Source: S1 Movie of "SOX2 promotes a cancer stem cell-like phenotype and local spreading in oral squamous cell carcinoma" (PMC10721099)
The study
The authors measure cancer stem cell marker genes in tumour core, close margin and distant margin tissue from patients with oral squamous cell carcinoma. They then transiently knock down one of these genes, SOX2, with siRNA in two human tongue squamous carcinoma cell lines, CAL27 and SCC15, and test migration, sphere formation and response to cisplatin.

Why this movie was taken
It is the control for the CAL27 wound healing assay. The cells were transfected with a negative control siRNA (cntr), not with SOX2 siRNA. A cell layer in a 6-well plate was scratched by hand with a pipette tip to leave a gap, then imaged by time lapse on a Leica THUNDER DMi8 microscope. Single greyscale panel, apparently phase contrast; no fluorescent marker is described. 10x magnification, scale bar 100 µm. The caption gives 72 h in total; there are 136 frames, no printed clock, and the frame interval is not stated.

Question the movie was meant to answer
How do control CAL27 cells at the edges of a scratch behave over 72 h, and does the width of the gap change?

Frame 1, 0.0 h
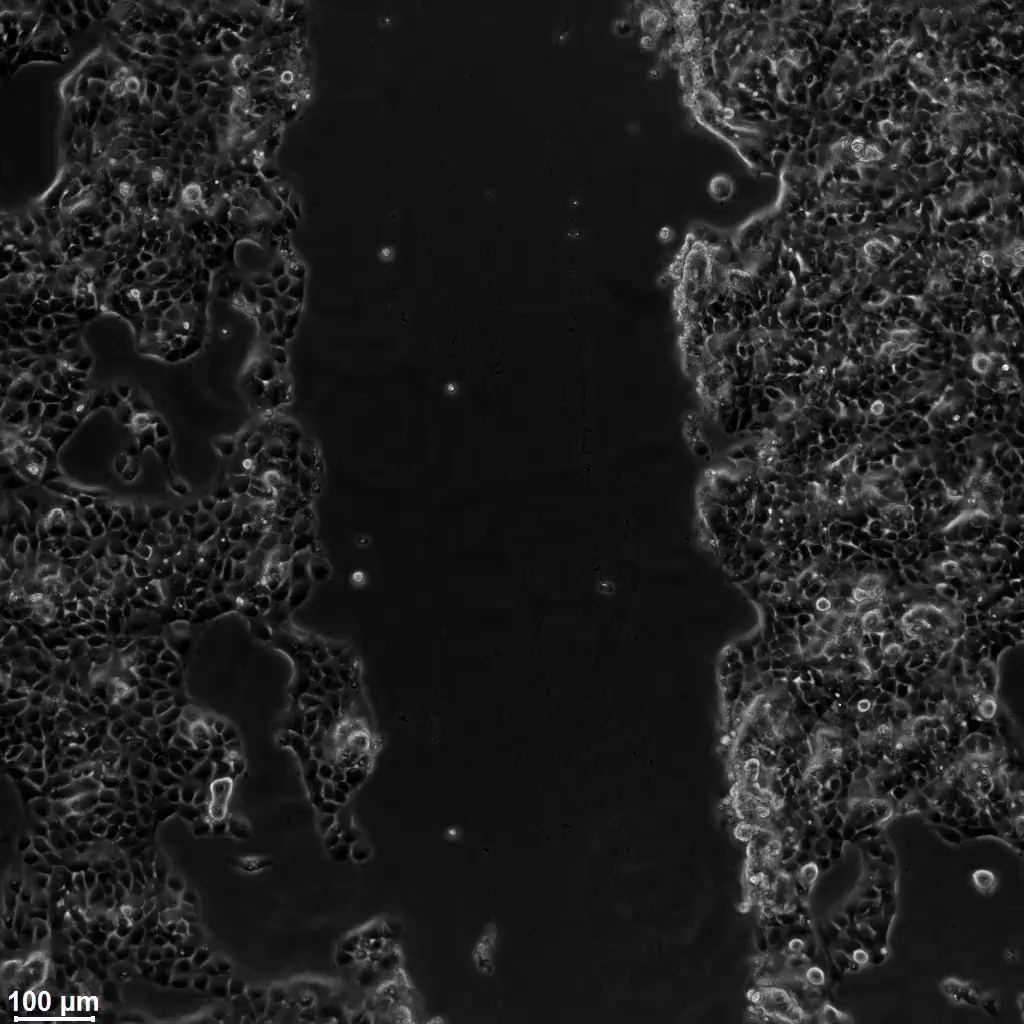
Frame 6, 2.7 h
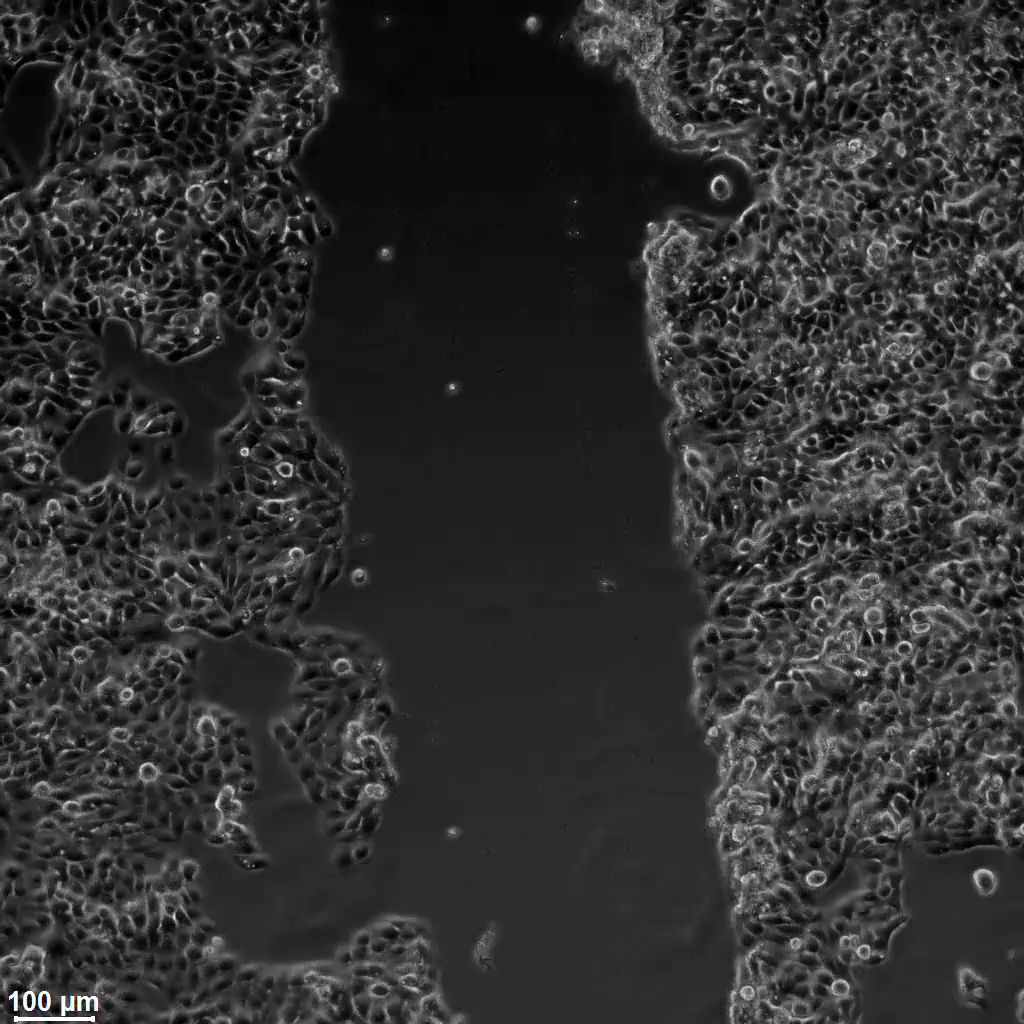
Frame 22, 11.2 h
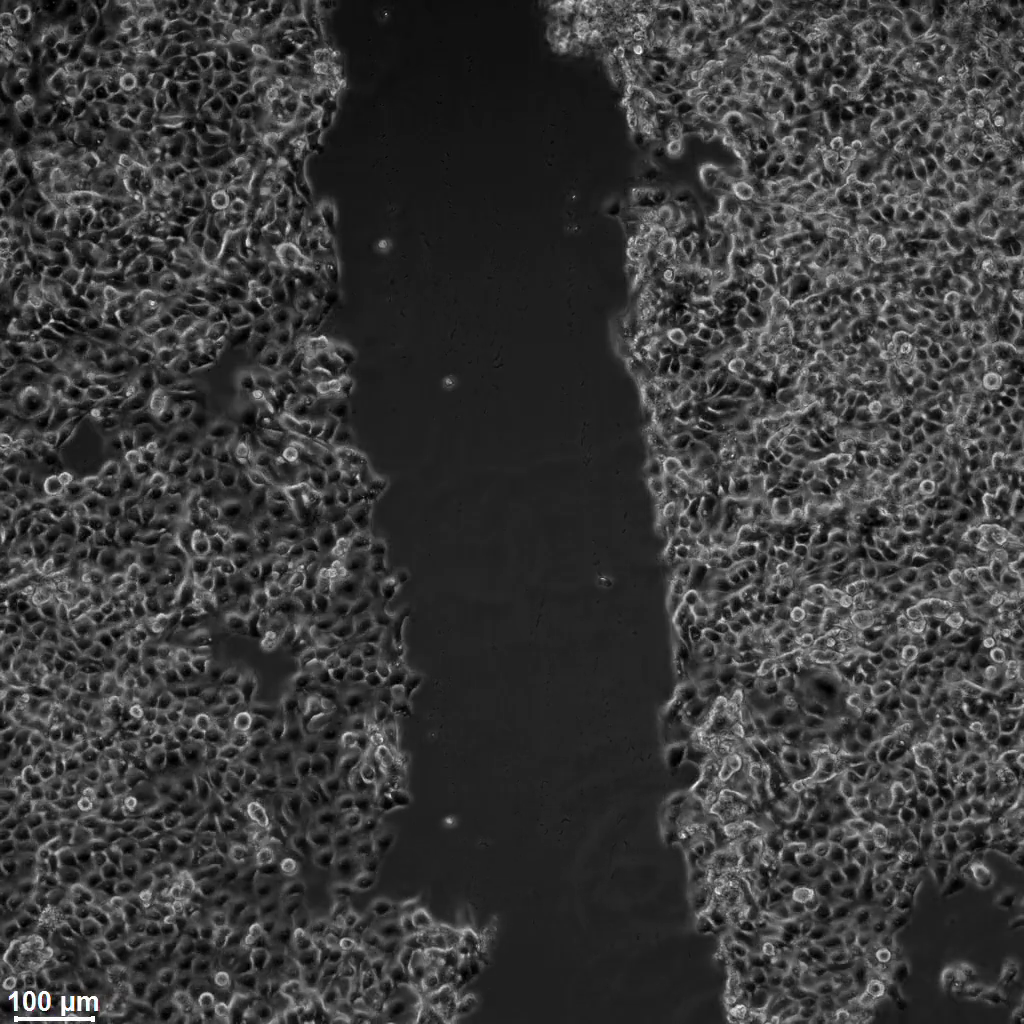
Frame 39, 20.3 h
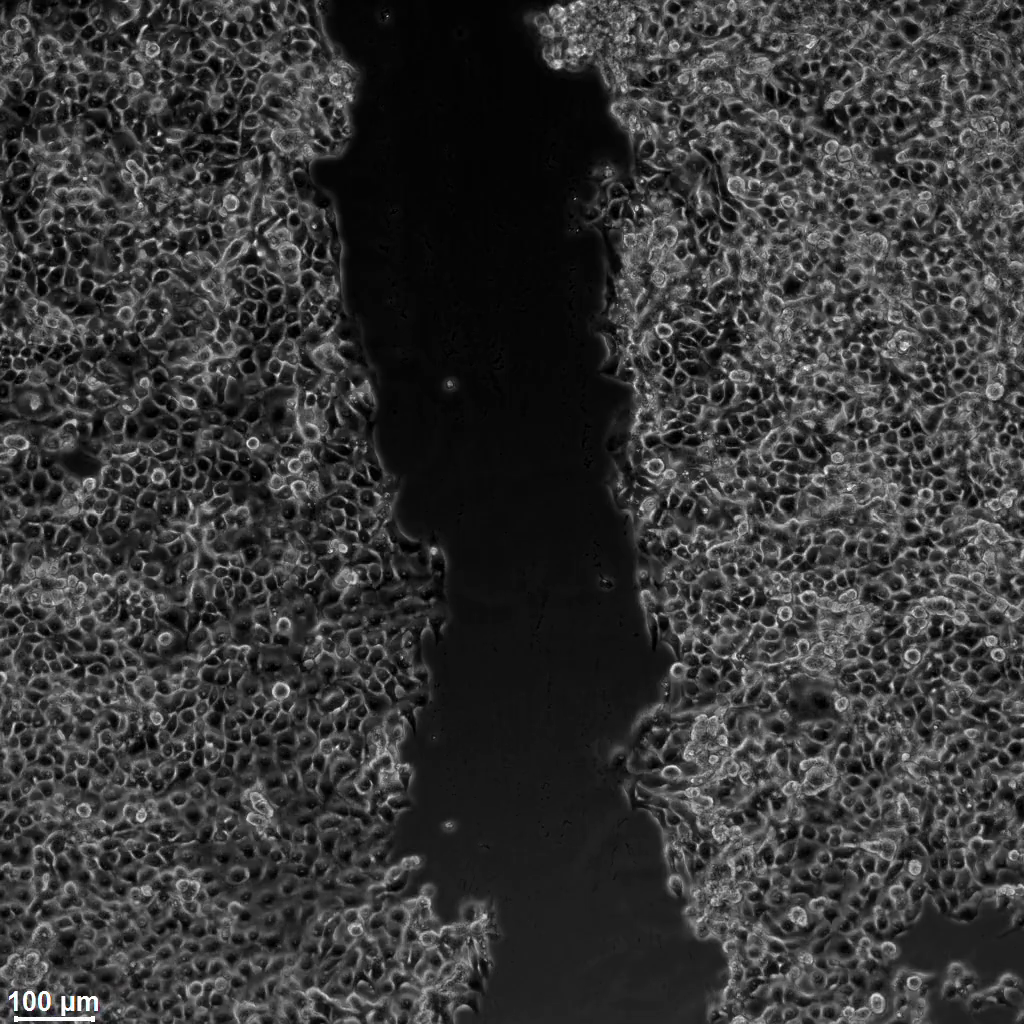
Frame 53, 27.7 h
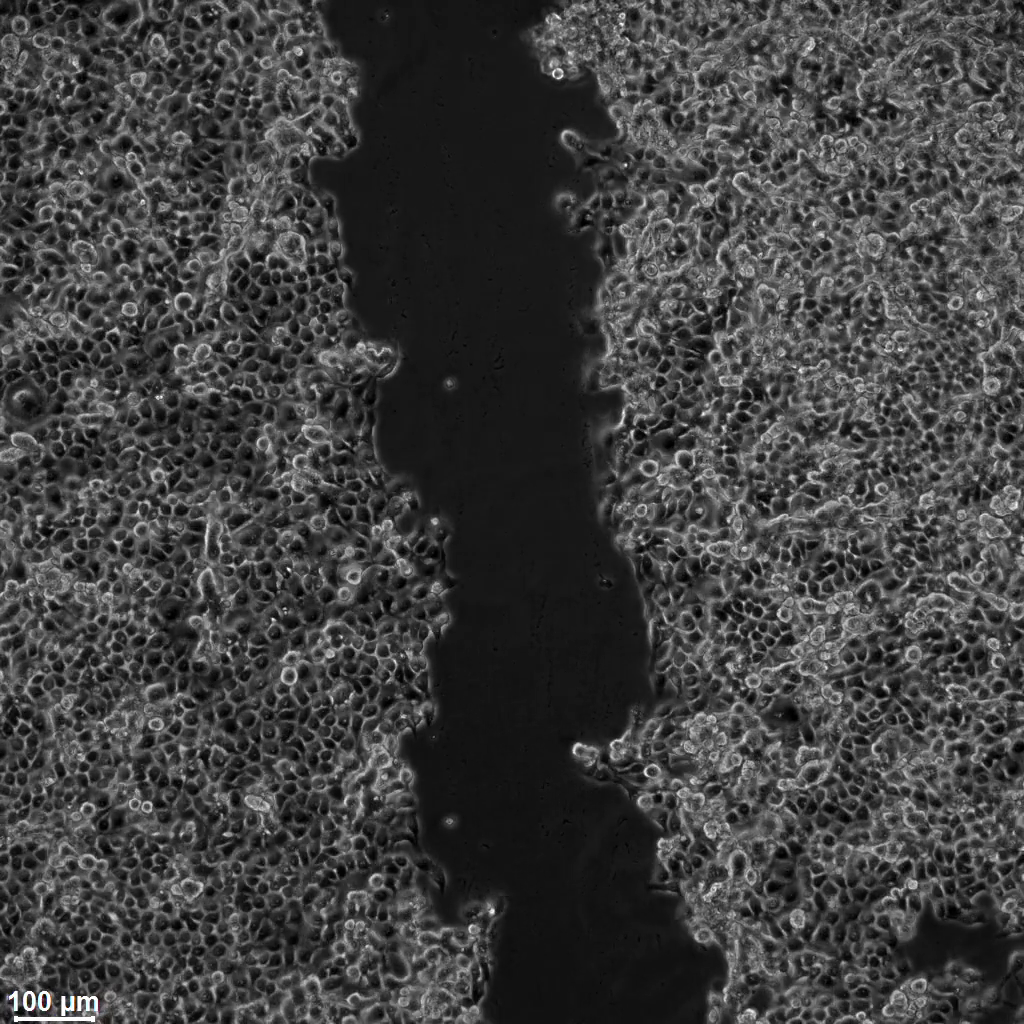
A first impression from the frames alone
The same cells heal unscratched bare areas fully but stall inside the scratch. Seen: the left-sheet holes, many 50-100 µm or wider, are mostly closed by about 11-16 h. The large bare area in the lower right corner shrinks steadily and is essentially filled by about 37-39 h. The wound between them is still open at 72 h, with edges that stop for tens of hours. Motility and cell supply are therefore adequate nearby. Inference: the scratched substrate may be altered (matrix or adsorbed protein scraped off), or closure may depend on being enclosed by cells. Established: pipette scratches can remove matrix along with cells. Confounds: the holes closed early and from several sides, and the corner area runs out of the field. If the substrate is the cause, gap width in this assay partly measures adhesion or matrix deposition, not only migration.

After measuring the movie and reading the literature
Small holes heal first because they are small
In one movie, bare patches beside a scratch in a cancer-cell sheet closed while the much wider scratch stayed open, but in the hours they shared the edges moved at broadly similar speeds, so width and later slowing are enough to explain most of the contrast, though the cause was not tested.

First, what is missing: nothing here can separate a changed floor from late slowing, because no outside hole remains after about 42 h. Insert gaps or late holes outside the scratch would be needed.

The contrast itself is real in this one field. Six of six outside bare areas were covered, the left ones by about 21 h and the corner by about 42 h, while the scratch kept 22% of its area at 72 h. But a gap closes when its edges have crossed it. The scratch was about 470 µm wide, the separate patches 52 to 211 µm in equivalent diameter, and the corner held living cells that helped fill it.

Dividing area loss by edge length in the same hours removes most of the difference. The corner edge was faster than the scratch in two of eight intervals, equal in one and slower in five. The left-side areas were 1.1 to 1.8 times faster in four of five intervals, which runs against pure geometry and may reflect concave shape (PMC4510701). All outside areas together were faster in two of four intervals, by at most about 1.5-fold, at three thresholds. None of this amounts to a scratch that holds cells back while the holes are closing.

Parts of the scratch edge do stop, late: 13% stayed within 10 µm from 20 to 48 h, 55% from 48 to 72 h. Motion in the intact sheet fell about five-fold to the measurement floor by 45 h, so slowing was not confined to the scratch. Its cause was not measured. Three of four scratches were still open at the end; the SCC15 control closed almost fully while its sheet kept moving.

What keeps the floor idea alive is late pockets enclosed within the scratch. Three of three that could be followed were still open at the end. Two shrank at about 0.2 µm/h; a third lost two thirds of its area within 8 h and then levelled off. Outside remnants of 1,800 µm² vanished in about 10.5 h, but earlier, when cells moved more. No groove could be shown. Published AFM found scratch-parallel grooves without slower closure (PMC6718675); non-adherent gaps can stay open (PMC4309897).

Figure 4B already shows and plots this slowing, incomplete closure with values matching mine; the holes are not mentioned in the passages read. I judge it ordinary: width plus time explains most of it (about 0.7), with shape and perhaps the floor contributing.

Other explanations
(1) Scratch-altered floor. FOR: pockets enclosed inside the scratch persist: B 727 to 226 µm² (50-72 h), C 1,771 to 1,224 (54-71 h), both roughly 0.2 µm/h; outside remnants of like size went to zero in about 10.5 h (L1 from 1,777 at 10.7 h; corner from 1,847 at 31.5 h). Bordering cells lie along the scratch with straight margins; small flecks in loose rows. AGAINST: pocket D shrank from 6,043 to 1,962 over 56-64 h before levelling off near 2,000; pockets appear only when the sheet has slowed; early scratch edges were not consistently slower; SCC15 control closes, although its own last enclosed pocket shrank from 25,806 to 3,382 and was still open at 72 h. Edge alignment was 0.31 at frame 1 and 0.28 at the end, so no gain in guidance. Main cause: 0.15; minor late contribution: 0.35.
(2) Enclosure/concave shape helps. FOR: left-side areas modestly faster in 4 of 5 intervals; inlet alone 4.9-6.2 µm/h at 5.3-10.7 h, with labelling caveat; known effect (PMC4510701). AGAINST: corner slower in 5 of 8; enclosed hole L1 took about 21 h; late in-scratch pockets are enclosed and slow. A contribution: 0.45; main cause: 0.1.
(3) Segmentation artefact: 0.05. Thresholds agree, but labelling errors affected separate left and inlet rates, and thin cells blur late borders.
(4) Outside patches may also be handling damage, hence not an intact-floor control; origin precedes frame 1, cannot be excluded.

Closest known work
Nearest opened: PMC6718675: pipette scratch, magnetic scratch and insert compared, with AFM. Same: tests floor damage; found scratch-parallel grooves (160 nm vs 40 nm relief) yet faster closure than exclusion gaps. Differs: equine tenocytes and chondrocytes, no holes in the same field. 
PMC4510701 (opened): gap curvature and fibronectin set local edge speed. Same: geometry and matrix both matter. Differs: damage-free patterned gaps.
PMC4309897 (opened): HaCaT sheets do not close 200 µm non-adherent gaps (critical diameter about 150 µm); MDCK fail at 100 µm. Same: open pockets are possible on poor floor. Differs: engineered floor; HaCaT do close 100 µm gaps, so small pockets alone do not prove a bad floor.
PMC8064576 (opened): endothelial scratch fast then slow after 5 h, barrier assay also run. Differs: cells, 24 h.
PMC12731330 (abstract only): matrix damage listed as a scratch-assay limitation. PMC5990758 (abstract only): density and jamming limit migration.
Left as new: only the same-field comparison of holes and scratch in CAL27, and the late pockets, both descriptive. Seven searches found no such comparison; not exhaustive.

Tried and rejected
Slower early scratch edge: not consistent. Separate left-hole and inlet rates: withdrawn for 2.7-5.3 h because of relabelling; pooled instead. Rising alignment with the scratch: absent. Drift from debris: crops contaminated, no usable drift value. Dark spot in right sheet as an unclosed hole: looks like a flat cell or dome with dense centre, unsure, not used. Median image for grooves: only flecks and compression blocks, and no known groove to test sensitivity, so it does not exclude grooves. Slit A: tracking lost after 53 h although visible, not counted. Sheet motion below 0.46 µm/h is unresolved by the method.

